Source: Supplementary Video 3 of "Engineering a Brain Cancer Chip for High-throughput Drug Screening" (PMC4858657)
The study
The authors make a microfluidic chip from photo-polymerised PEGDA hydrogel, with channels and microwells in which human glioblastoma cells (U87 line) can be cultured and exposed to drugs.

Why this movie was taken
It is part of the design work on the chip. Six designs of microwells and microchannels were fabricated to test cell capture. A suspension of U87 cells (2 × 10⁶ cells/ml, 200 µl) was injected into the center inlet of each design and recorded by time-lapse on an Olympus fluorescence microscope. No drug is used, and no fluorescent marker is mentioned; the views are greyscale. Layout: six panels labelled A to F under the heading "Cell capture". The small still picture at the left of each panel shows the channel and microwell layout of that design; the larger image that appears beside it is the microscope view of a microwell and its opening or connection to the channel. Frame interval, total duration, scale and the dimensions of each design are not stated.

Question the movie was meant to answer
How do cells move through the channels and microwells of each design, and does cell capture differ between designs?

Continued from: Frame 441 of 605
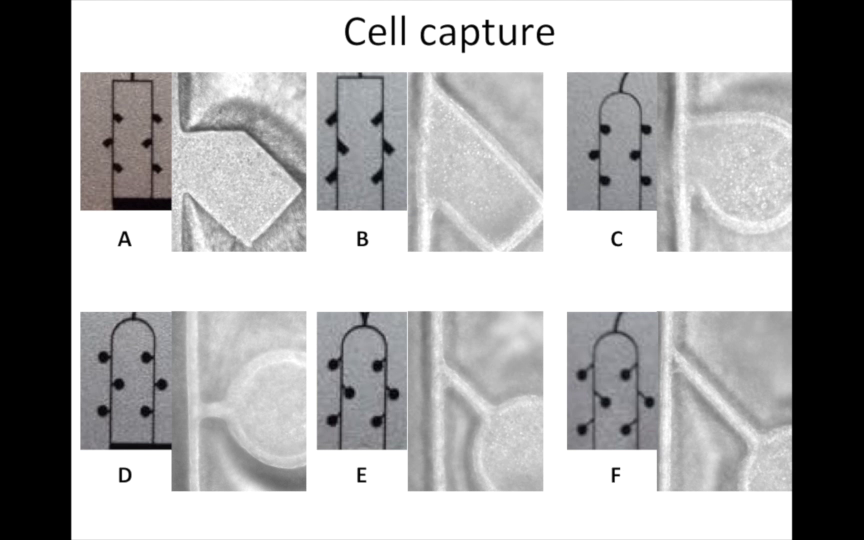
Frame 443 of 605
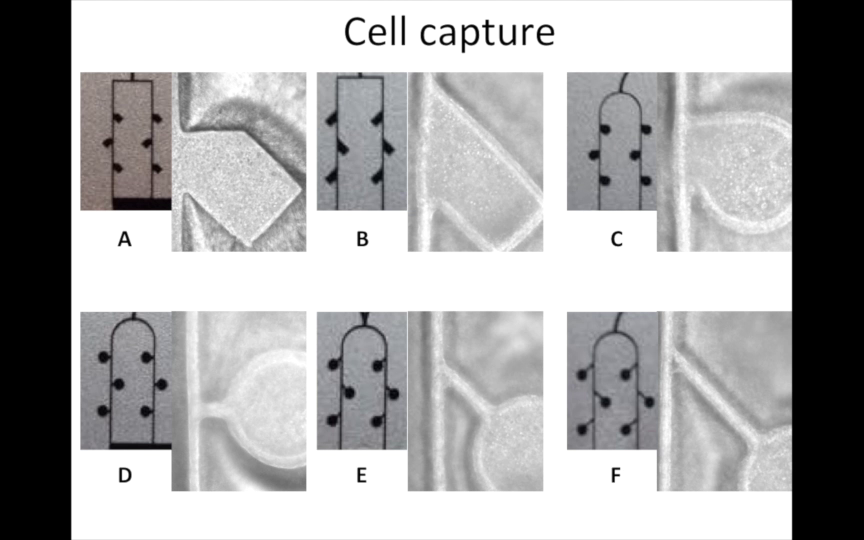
Well D still holds moving U87 cells. Its well, neck and surrounding hydrogel all become paler together in one step, which is a change of exposure because solid gel cannot gain cells. In the same step, however, the fine pattern inside the well shifts again while the walls and neck keep their form, so the cells admitted in the preceding views have not come to rest.

Some bright points stand out in the lower part of D's well, away from the neck. They lie where the bright group of cells had been swept, so they are probably rounded cells of that load, although individual ones cannot be followed across this step.

The other five wells show the same images as before. Their recordings appear to have stopped, so C's unchanged pattern is not evidence that its cells have settled or are being retained.

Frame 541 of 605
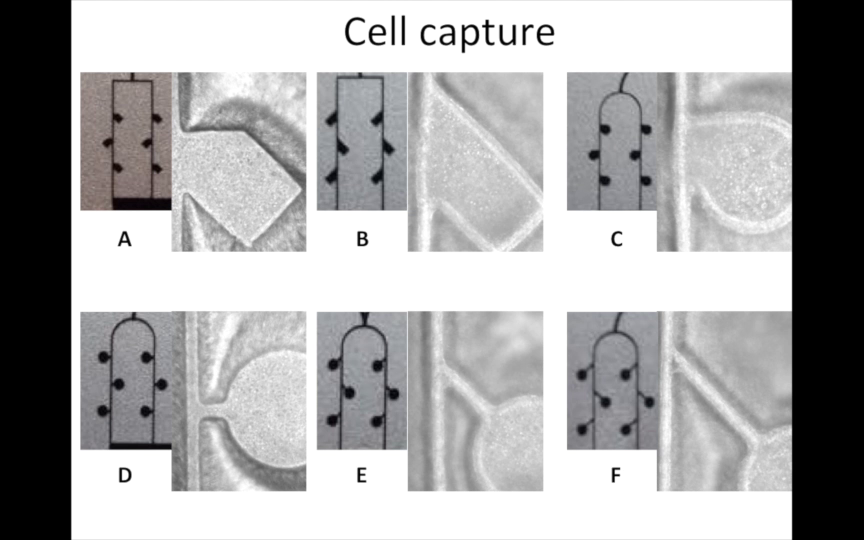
Well D's captured U87 cells settle and come to rest. Over several steps the focus moves down until walls, neck and gel are sharp, and a dense, fine grain becomes visible across the well up to its walls. At a closely similar focus before loading this well was nearly featureless, and the new grain does not match the earlier floor specks, so it is a layer of cells and not base texture. Roughly 70 bodies are resolved in the part of the well where about 5 or fewer were resolved before.

After the refocusing, the walls hold still and successive views of the grain become more and more alike, until the view stops changing. Cells carried in by the jet are therefore losing their motion as the fluid slows, as expected of rounded, unattached cells sinking to the floor of a sheltered well. The even cover suggests that circulation spread them before they settled.

A, B, C, E and F show the same images throughout, and D joins them at the end. These recordings have ended on held images, so their stillness cannot test retention.

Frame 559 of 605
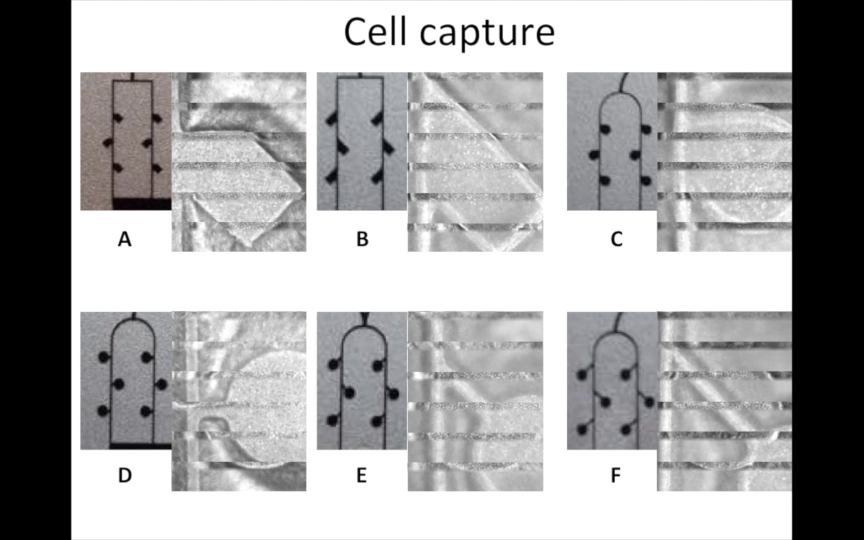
No U87 cell visibly moves, arrives or leaves in this interval. All six views are being replaced together by other images, in widening horizontal strips, so this is an edited transition rather than a response of the cells or the hydrogel. Between the strips, C's rounded cells keep exactly the pattern they had before, and the walls and necks of the other wells stay in place.

This supports the suspicion that the recordings had ended on held images, and it means C's load was last informative before that hold. Retention over the held period therefore remains untested in every design.

The incoming strips show a darker, coarse grain, which in C and E runs across regions that were smooth hydrogel. The strips are too narrow to tell cells from gel texture, or even to match the same well. Whether the new views show cells kept in the wells must wait until they are complete.

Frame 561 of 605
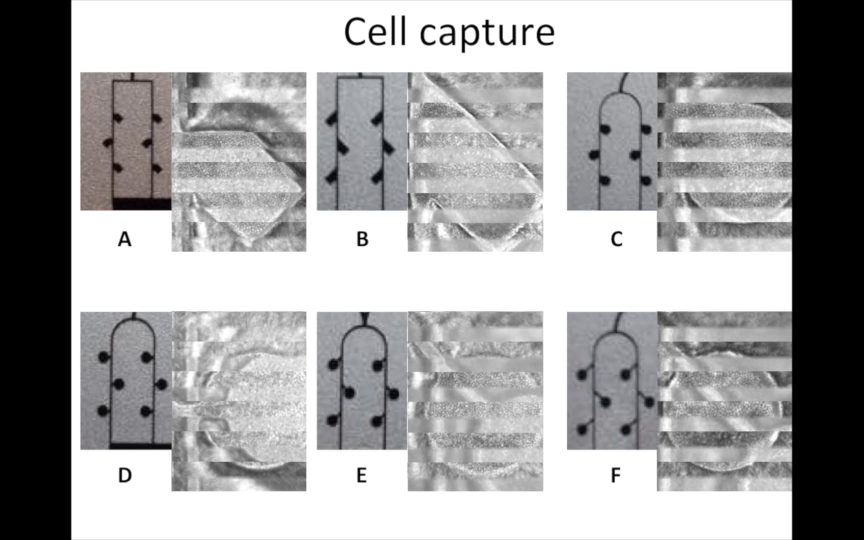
No U87 cell is seen moving or being captured here, because separate views are still replacing the held images. Enough now shows to suggest what the wells contain. In every design the incoming well has a fine, dense grain. In C it extends through the mouth toward the channel, while the solid hydrogel beyond the well wall looks streaked rather than granular. Grain confined to the fluid spaces fits a layer of rounded U87 cells that settled once flow slowed, including behind the necks of D, E and F, where moving bodies were seen during loading. Bare base would follow the same outlines, but sharp views before loading showed smooth floors in A, B and C and only scattered specks in D and E, so it is the weaker explanation.

E and F now appear as whole round wells in different framing. My earlier remark that E's grain crossed smooth hydrogel was therefore misleading, since much of it lies inside the newly framed well. The change cannot be read as sudden filling, and the elapsed time is unknown.

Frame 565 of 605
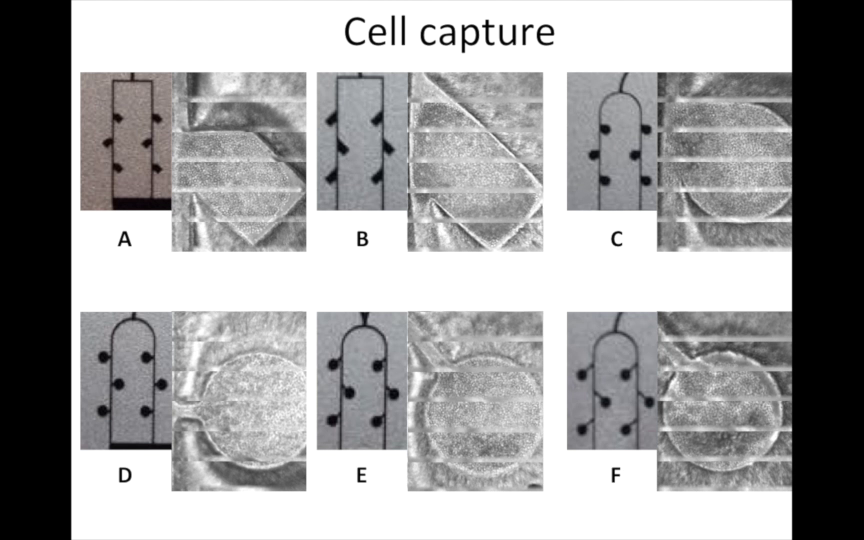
No U87 cell is seen arriving or moving here, but the replacement views are now almost complete and show dense, fine grain filling each well to its walls or nearly so, while the gel outside is smoother or streaked. In C it consists of small, closely spaced bodies that continue through the broad mouth toward the channel. In D, E and F it fills the round well, while the necks look smoother; F's grain is patchy, with darker areas.

A settled layer of rounded cells would look like this, and F's patchiness fits uneven settling. The floors of A, B and C were smooth before loading and those of D and E bore only scattered specks, so exposed base texture does not readily explain it. Yet at 2 × 10⁶ cells/ml, one filling of a shallow well should probably leave only a sparse layer, so such coverage would require flow to keep delivering cells that stay behind. The repeated renewal of moving bodies during loading is consistent with that. These views support capture in all six designs but, without counts, do not rank them.

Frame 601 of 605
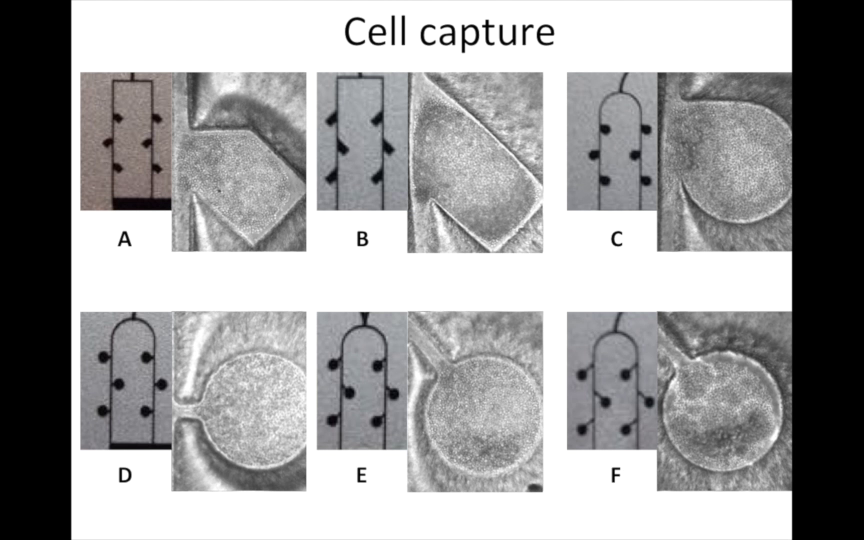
The wells end the movie lined, most probably, with settled, still rounded U87 cells. In C, small bodies are closely spaced across the well, while a darker zone at the mouth holds fewer, more separate bright bodies; no such zone was present before loading. This fits cells accumulating in sheltered fluid and lying thinner where channel flow reaches in. B is darker near its channel side and toward its far end. In A and F a smooth strip separates the grain from part of the well wall, which a continuous base texture would not do, although a sloping wall might look similar. F also has bright bands crossing its well and a dark, coarse area below. E's weaker dark area on its lower side should not be read as fewer cells, because that part of the well was already darker before loading.

Once complete, the views stay fixed, so they probably are stills and cannot test retention. Together with the moving bodies seen earlier, they support capture behind both broad mouths and narrow necks, but without counts or matched loading times the designs cannot be ranked.

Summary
Injected U87 cells behave as rounded, nearly passive particles: channel fluid carries them into hydrogel wells, where slower, sheltered flow lets them settle. Layout stills and held images come first (to about frame 225); specks then visible in D and E are not loaded cells, and D's return in identical places later, so they mark the floor. Rounded cells appear in B and A by frames 251–253, mainly near the mouth, then in C by 275, and C fills inward to its far half by 299. From about 275 in E and 277 in F, bodies inside the wells change position from view to view while walls and gel stay fixed, so cells are moving behind those necks. D loads last in the movie: single bodies emerge from its neck from about 351–363 and a dense stream enters near 415. Cells in A and D then come nearly to rest, by about 429 and 517, while the B, C, E and F recordings stop with cells still moving. Replacement views, clear by 601, show dense grain in all six wells. Since the floors of A, B and C were smooth before loading and D's almost empty at matched focus, this is most probably settled cells. No spreading or aggregation is demonstrated. Real elapsed time is unknown.

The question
The movie answers the first part fairly well. Cells enter broad-mouthed wells A, B and C near the mouth and come to lie deeper over frames 251–327. They also pass narrow necks: in D, entry can be followed over several views, from a few bodies to a stream that spreads across the well while its brightest group shifts along the far side, as a circulating flow would carry it. In E and F, entry is inferred from moving bodies in the wells. Capture therefore occurs in all six designs as far as these views show. Whether it differs is not answered. D filled later, but loading times and recording intervals may differ between designs, focus and framing vary, and there are no counts. The final views are probably stills, so retention under renewed flow is untested.

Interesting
First, A and D show motion dying away: successive views become almost identical inside the well while the walls never moved. Cells probably keep circulating after entry and settle only as flow slows. I am fairly confident in the slowing, less in the cause, because time between images may also change. Tracking labelled cells with timed images and tracer beads would test it.

Second, D's narrow neck delivered a jet that reached the far side and left an even layer, whereas C ends thinner at its broad mouth. A neck may therefore protect the settled layer while the jet still mixes it, and so influence where later aggregates form. Confidence is low to moderate, with one well per design. Comparing cell density maps in many wells, before and after a rinse, would test it.

Third, the wells look denser than one filling should give. Assuming a depth of about 200 µm, and taking glioblastoma cells as about 15 µm across (PMC8983150), complete settling would cover under a tenth of the floor. Wells may therefore accumulate cells from continuing flow. Confidence is moderate; counting cells in wells and outflow against injected volume would test it. In a later chip by the same group, 83% of cells were lost during seeding when the flow layer above the wells was nearly absent (PMC8983150), so efficiency cannot be inferred from full wells.

